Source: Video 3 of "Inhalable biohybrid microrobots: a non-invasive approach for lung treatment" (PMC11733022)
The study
The authors use the single-celled green alga Micromonas pusilla (strain CCMP 1545; ellipsoid body about 1.2 µm, one flagellum), which they call an "algae robot", as a possible drug carrier for the lungs. They turn algal suspensions into an aerosol with a jet nebulizer and test the algae afterwards, in vitro and in mice.

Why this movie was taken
It is part of the basic description of the aerosol. Algae in PBS were nebulized and the aerosol droplets were collected into olive oil, so that single droplets could be viewed under a fluorescence microscope at 22 °C. Red is the algae's own chlorophyll autofluorescence (Cy5 channel); no dye is described. The paper imaged such droplets in brightfield and Cy5; which channels each part of the movie shows is not stated. The file opens with a title card. The algal concentration and air flow used, the frame interval, the playback speed and the scale are not given for this movie.

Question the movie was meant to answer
Are algae present inside the aerosol droplets after nebulization, and do they move there or not?

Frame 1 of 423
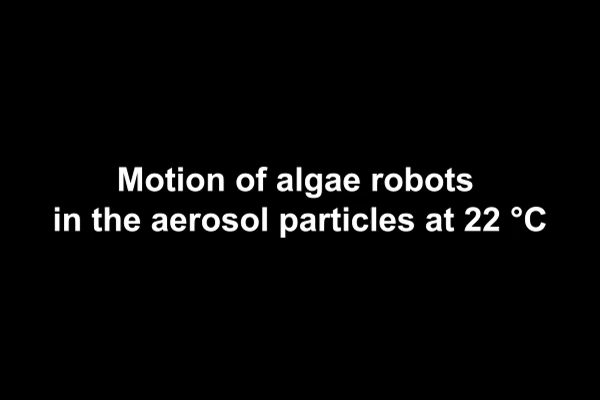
The system is a suspension of *Micromonas pusilla*, a green picoalga whose roughly 1.2 µm body carries a single flagellum. In work on this genus, the cell is packed around one chloroplast and one mitochondrion, and the beating flagellum pushes it from behind. ATP-driven dynein motors slide the flagellar microtubules, so swimming requires an intact flagellum and a working energy supply. Chlorophyll in the chloroplast fluoresces without added dye and so marks each cell's position, but that signal alone does not prove the cell is alive, since pigment can outlast motility.

Jet nebulization exposes the cells to shear and to new air–liquid surfaces, which could shed flagella or rupture the thin, wall-less body. Each PBS droplet caught in olive oil then becomes a tiny closed pool, where the oil limits evaporation and the interface confines the swimmers. The experiment asks whether droplets contain algae and whether these still move. At this size Brownian jitter is appreciable, so active swimming should appear as sustained, directed runs and turns, differing between neighbours, whereas flow would carry cells together.

The state of the cells is still unknown: this frame is only the title card, announcing motion at 22 °C, and shows neither droplets nor algae.

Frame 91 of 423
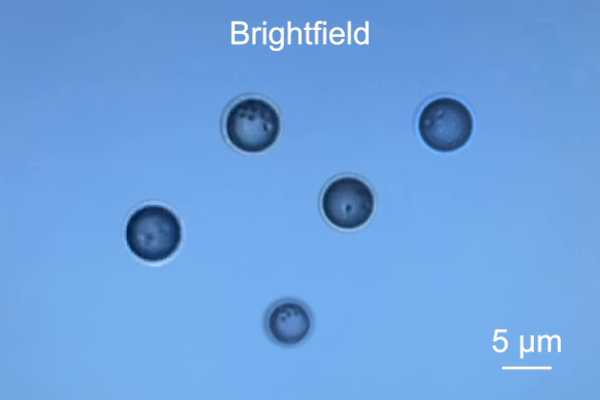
The aerosol has now become separate pools of PBS in oil, held spherical by interfacial tension, and most or all of them seem to carry cells. By the 5 µm bar, four droplets are roughly 5.5 µm across and the fifth about 4 µm, near the size range generally regarded as able to reach the lower airways. They hold from one to several grains of about 1 µm, a fair match for *Micromonas* bodies that passed through the nebulizer without bursting. Brightfield alone cannot separate algae from debris, so chlorophyll must confirm this.

A few cells in under 100 fL implies more than 10¹⁰ per mL, so the stock was probably very dense, evaporation concentrated it, or loaded droplets were chosen for filming. Each swimmer has only a few body lengths of room, so frequent wall contacts are expected. Grains gather toward one side in two droplets, perhaps through adhesion, swimming or chance. This first view cannot yet show motion.

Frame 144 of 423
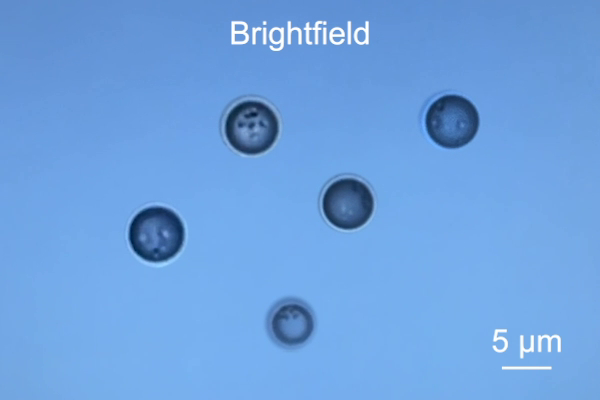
The algae-sized grains travel inside their droplets in smooth, directed paths, which suits swimming cells better than passive jitter. In the central droplet a grain leaves the lower rim, glides through the middle and reaches the opposite rim, covering about 2.5 µm almost straight in some 20 frames; it and its neighbours then fade, probably against the dark rim rather than being lost. In the left droplet a cell rounds half a turn, and another follows in the same sense. A grain in the most heavily loaded droplet sweeps a curved run of nearly 3 µm while its neighbours go other ways, so firm adhesion is not holding them. Cells in the smallest droplet stay mostly near one side, though one loops through the middle.

The droplets drift by at most about 0.7 µm and keep their size, so bulk drift cannot explain this, and rapid evaporation is not evident. Brownian motion can carry 1 µm bodies this far, but it should not keep their direction over so many frames. A flagellum steered by the curved wall is the likeliest cause; circulation inside a droplet remains possible, since the left droplet's cells turn the same way.

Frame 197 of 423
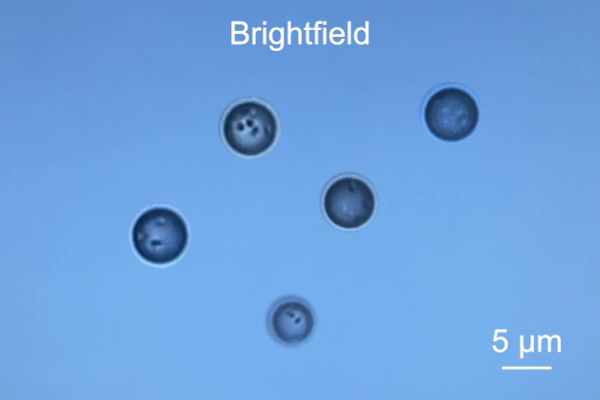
The cells repeat directed journeys, and the central droplet shows them most clearly. Two grains in succession come into focus near the lower rim and rise past the middle toward the upper rim, the second in one continuous glide of about 2.4 µm over 20 frames. Before this, faint grains slip down along the adjoining wall, so the cells appear to follow a closed circuit: inward and up through the middle, then back along the interface. Their return supports the view that the earlier fading was focus or rim shading, not loss.

In the smallest droplet a grain leaves its neighbours, skirts the far side and returns to them in one unbroken loop, so firm adhesion looks unlikely for that cell. The left droplet's cells keep circling in one sense, while cells in the crowded droplet turn in opposite senses at the same time and do not rotate as a block. The droplets themselves drift less than 1 µm.

Flagellar swimming turned back by the wall would look like this, and the straightness of the runs argues against diffusion alone. The shared route in the central droplet could also be drawn by circulation within that pool, so propulsion is favoured but not proven.

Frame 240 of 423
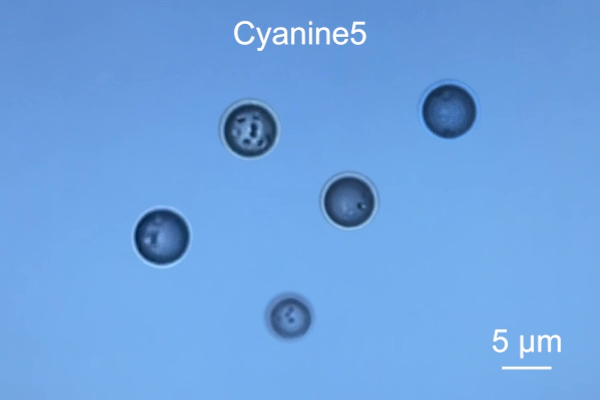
The central droplet's cells complete their circuit by following the wall. A grain that had reached the upper rim fades there, a grain appears on the adjoining side, and one then descends beside the interface until it stands lower down and slightly inward, where the earlier crossings began. This fits one cell tracing the interface, because a swimmer meeting a wall tends to slide along it. Two grains overlap midway, so it could also be a hand-over between cells.

The crowded droplet shows about five distinct grains at first and at least six later, so it probably holds more algae than any single focal plane reveals; division is not needed to explain this. The left-hand droplet's cells continue part of a turn in the same sense as before, then gather on one side, perhaps through wall-hugging or weak attachment.

The title now reads Cyanine5 in the last view, but it is still brightfield, so chlorophyll has yet to confirm identity. The orderly travel makes Brownian motion alone unlikely, but not a circulating flow.

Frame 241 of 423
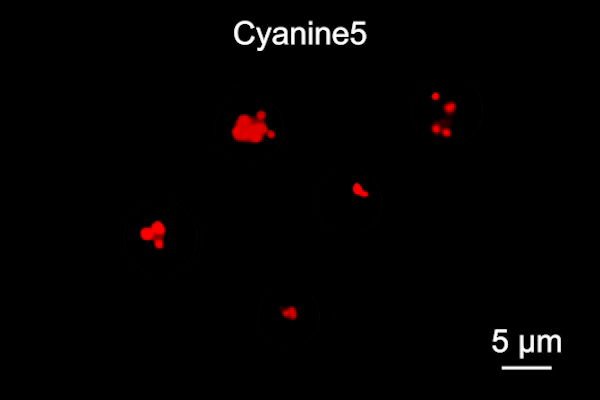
The droplets do carry algae: all five now show compact chlorophyll autofluorescence, so the grains are mostly *Micromonas* rather than debris, and their chloroplast pigment survived nebulization. The upper-right droplet, almost featureless in brightfield, holds at least four cells; the left one holds about three, and the central one at least two touching or overlapping. The most crowded droplet shows a merged mass with two cells set apart. Glare and overlap through its depth probably make separate cells look clumped, since brightfield resolved them.

This is a change of channel, not a sudden response of the cells. The faint droplet outlines lie within about 0.2 µm of their last brightfield positions, so this recording probably follows the earlier one closely rather than replaying the same moments. The central droplet's signal lies about 1.5 µm from its last brightfield grain, but the pause between recordings is unknown, so that offset is not evidence of swimming. No diffuse glow fills the droplets, which fits largely intact cells, although the dark background could hide weak leakage. Pigment confirms identity, not viability or flagellar activity.

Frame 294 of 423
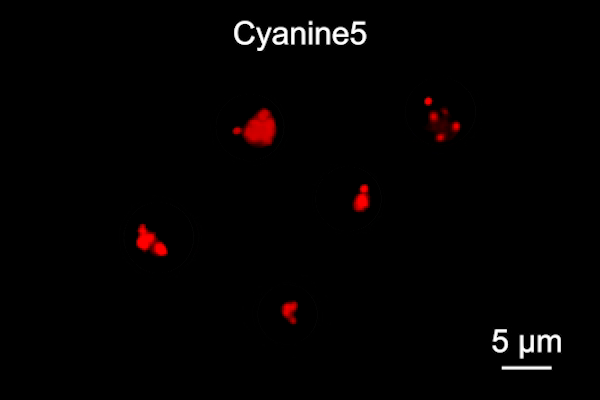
The chlorophyll-bearing cells are themselves travelling, so the algae do move inside the droplets after nebulization. In the upper-right droplet a cell passes beneath the upper wall, comes up against a cell that keeps its place at the edge, then leaves it and continues the same way round; its neighbours also turn in this sense. The stationary cell shifts only with the droplet's drift and is probably held at the interface, perhaps by adhesion or flagellar damage.

In the smallest droplet one cell swings as a separate lobe around its grouped neighbours in a smooth arc. In the left droplet a cell leaves its neighbours and rejoins them. The central droplet's two bright cells part, merge in projection, part again to about 2.5 µm and close up, while a dimmer third cell shows briefly between or beside them, which fits neither firm sticking nor division. One cell at the crowded mass's margin merges into it as another buds from the opposite margin, while most of the mass stays unresolved.

Pigment signal persists without spreading, consistent with intact cells. Several cells hold a curved course for many frames, which diffusion alone would not be expected to produce; swimming along the wall, or circulation within a droplet, would.

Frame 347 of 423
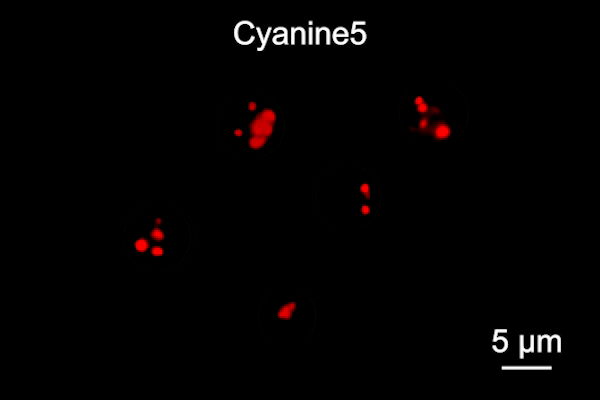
The algae keep exchanging neighbours, and their apparent clumps come apart, so most are loosely grouped rather than glued together. The clearest traveller is in the upper-right droplet, where a cell rounds well over half a circuit in one sense, passing its neighbours, at about 2 µm per 16 frames along a nearly smooth curve. The edge cell there still moves mainly with the droplet, strengthening the case for attachment at the interface, although a neighbour ends beside it.

The left droplet's merged chlorophyll signal resolves into four cells, one more than counted before. The central droplet's three cells separate clearly for a time, one heading down along the same half of the pool and then back. In the crowded droplet, one cell separates from the mass near the end, while another stays near the opposite margin.

The central cells remain in one half of their droplet. In the authors' tracked open-bath movie, an alga just after nebulization covers about 80 µm in a 2-s clip, so these cells advance far less per frame if playback is similar. Tight walls, vertical travel hidden by projection, or damaged flagella could slow them. Sustained curved travel favours propulsion over diffusion, but the shared sense of turning leaves a circulating flow possible.

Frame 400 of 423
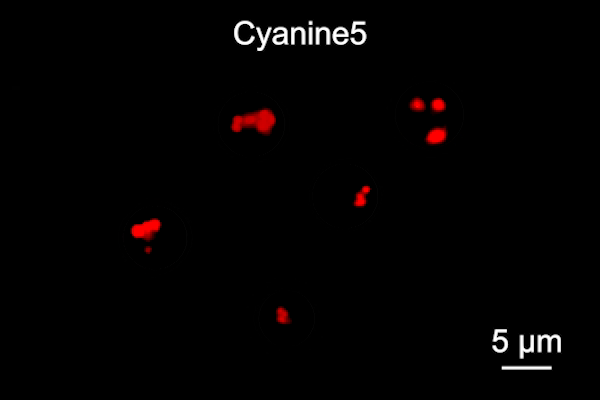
The algae go on circulating within each pool, at rates that still differ between neighbours. In the left droplet a cell travels over the top of the group to its far side, about 2 µm in 16 frames, while another there turns the opposite way, which is hard to ascribe to one simple rotation of the pool. Its cells then draw together before one reappears on the opposite side of the group.

The central droplet resolves three chlorophyll-bearing cells for many frames; they then close into a short chain, still mostly in one half of the droplet. In the crowded droplet, the merged signal opens into a cup, compacts and then stretches to about 4 µm, so the cells shift past one another and are not one rigid clump.

In the upper-right droplet, the probable interface-held cell stays near its edge. It briefly looks ring-like while its neighbours' signal swells and then separates by about 3 µm, probably from defocus and overlap rather than pigment rearrangement or new cells.

In the smallest droplet a lobe swings from one end of the compact signal to the other in an arc, so at least one cell moves around its neighbours rather than the whole group tumbling as one. Directed travel persists, though its motor is not itself visible.

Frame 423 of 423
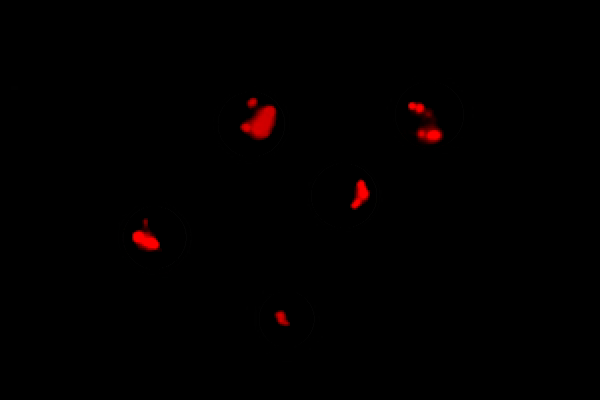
The algae finish as they began, travelling in short curved paths within their pools. In the upper-right droplet, a chlorophyll-bearing cell parts from the lower pair, moves about 1.5 µm up along the nearby wall, then turns inward and dims, probably out of focus; this keeps the sense of circling seen there before. The edge cell barely shifts while a neighbour closes in on it. The central trio opens to nearly 3 µm and folds into a bent chain, staying in its half of the droplet. In the smallest droplet one cell separates as a side lobe and sweeps about 1.6 µm around its neighbours in roughly ten frames before merging with them again, so the group is not rigidly fused.

If the faint outlines mark the interface, the larger droplets are nearer 7 µm, and my volume estimate was low by about half. They keep nearly the same size to the end, so the oil has largely held evaporation in check.

The movie thus shows pigmented, apparently intact algae that make directed, looping journeys inside aerosol droplets, as swimmers steered by a curved wall would. Circulation within each pool is not fully excluded. A known frame interval and a killed-cell control would be needed to establish flagellar activity.

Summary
Each nebulized PBS droplet, caught in olive oil, acts as a tiny closed pool for *Micromonas*, a wall-less alga normally driven by one flagellum. After the title card (frames 1–90), brightfield views show five droplets holding roughly 1 µm grains (frame 91). From frames 91 to 240 the grains make smooth, directed runs: in the central droplet they cross about 2.5 µm in 20 frames (117–137, and again 175–195) and return along the wall, and in the left droplet cells circle in one sense. The droplets keep their size and drift slowly.

At frame 241 the channel changes, and chlorophyll autofluorescence appears in all five droplets, identifying the grains as mostly algae. Through frame 423 the cells part, regroup and keep circling. One upper-right cell rounds well over half a circuit between frames 309 and 347, past another that stays fixed at the edge. The left droplet resolves into four cells by frame 347. The central one shows a faint third cell from frame 251 and three clear cells by frame 325, mostly in one half. The pigment stays compact, consistent with intact cells.

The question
The movie answers the first half clearly and the second half largely. Algae are present after nebulization: all five droplets contain compact chlorophyll signals from frame 241 to the end. They also move relative to one another and to their droplets, both as grains (91–240) and as fluorescent cells (241–423), so droplet drift cannot explain the motion.

The movement is directed. Many cells keep their course over eight or more frames, whereas simulated Brownian cells confined in a similar sphere do not. Swimming is therefore the favoured reading, and unconfined cells in the authors' PBS recording also swim in smooth curves and loops. Circulation inside a droplet is the main alternative, because cells in one pool often turn the same way. Opposite senses in different droplets rule out one stream through the field, and simultaneous opposite turns within the left and crowded droplets weaken a simple shared rotation. Flagella are not visible, and this movie has no killed-cell control or stated frame interval.

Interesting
Cells circle in loops only 2–3 µm wide, and the sense differs between droplets: one way in the left droplet in brightfield (97–219), the other in the upper-right droplet (241–374). Curved swimming guided by the wall, or flow driven inside each pool, could cause this. I am fairly sure of the pattern but unsure of the cause. Three-dimensional tracking of live, killed and deflagellated cells with passive beads in the same droplets would separate these.

The runs cover only about 0.1–0.17 µm per frame. In the authors' 2-s tracking movie a cell just after nebulization covers about 80 µm in 59 frames. If playback is alike, droplet cells move at roughly 3–5 µm per second, some ten times slower. Wall drag, hidden vertical motion, flagellar damage, or the different medium and temperature could contribute. Confidence is low until the frame interval is known; speeds in droplets of increasing size would test confinement.

The chlorophyll remains compact with no diffuse glow filling the droplets (frames 241–423), although this marine, wall-less alga probably faces hypo-osmotic stress in PBS as well as nebulizer shear. Its membranes may tolerate both. Confidence is moderate, since weak leakage could be hidden. Membrane-integrity dyes and photosynthetic yield, measured in PBS and seawater with and without nebulization, would test it.

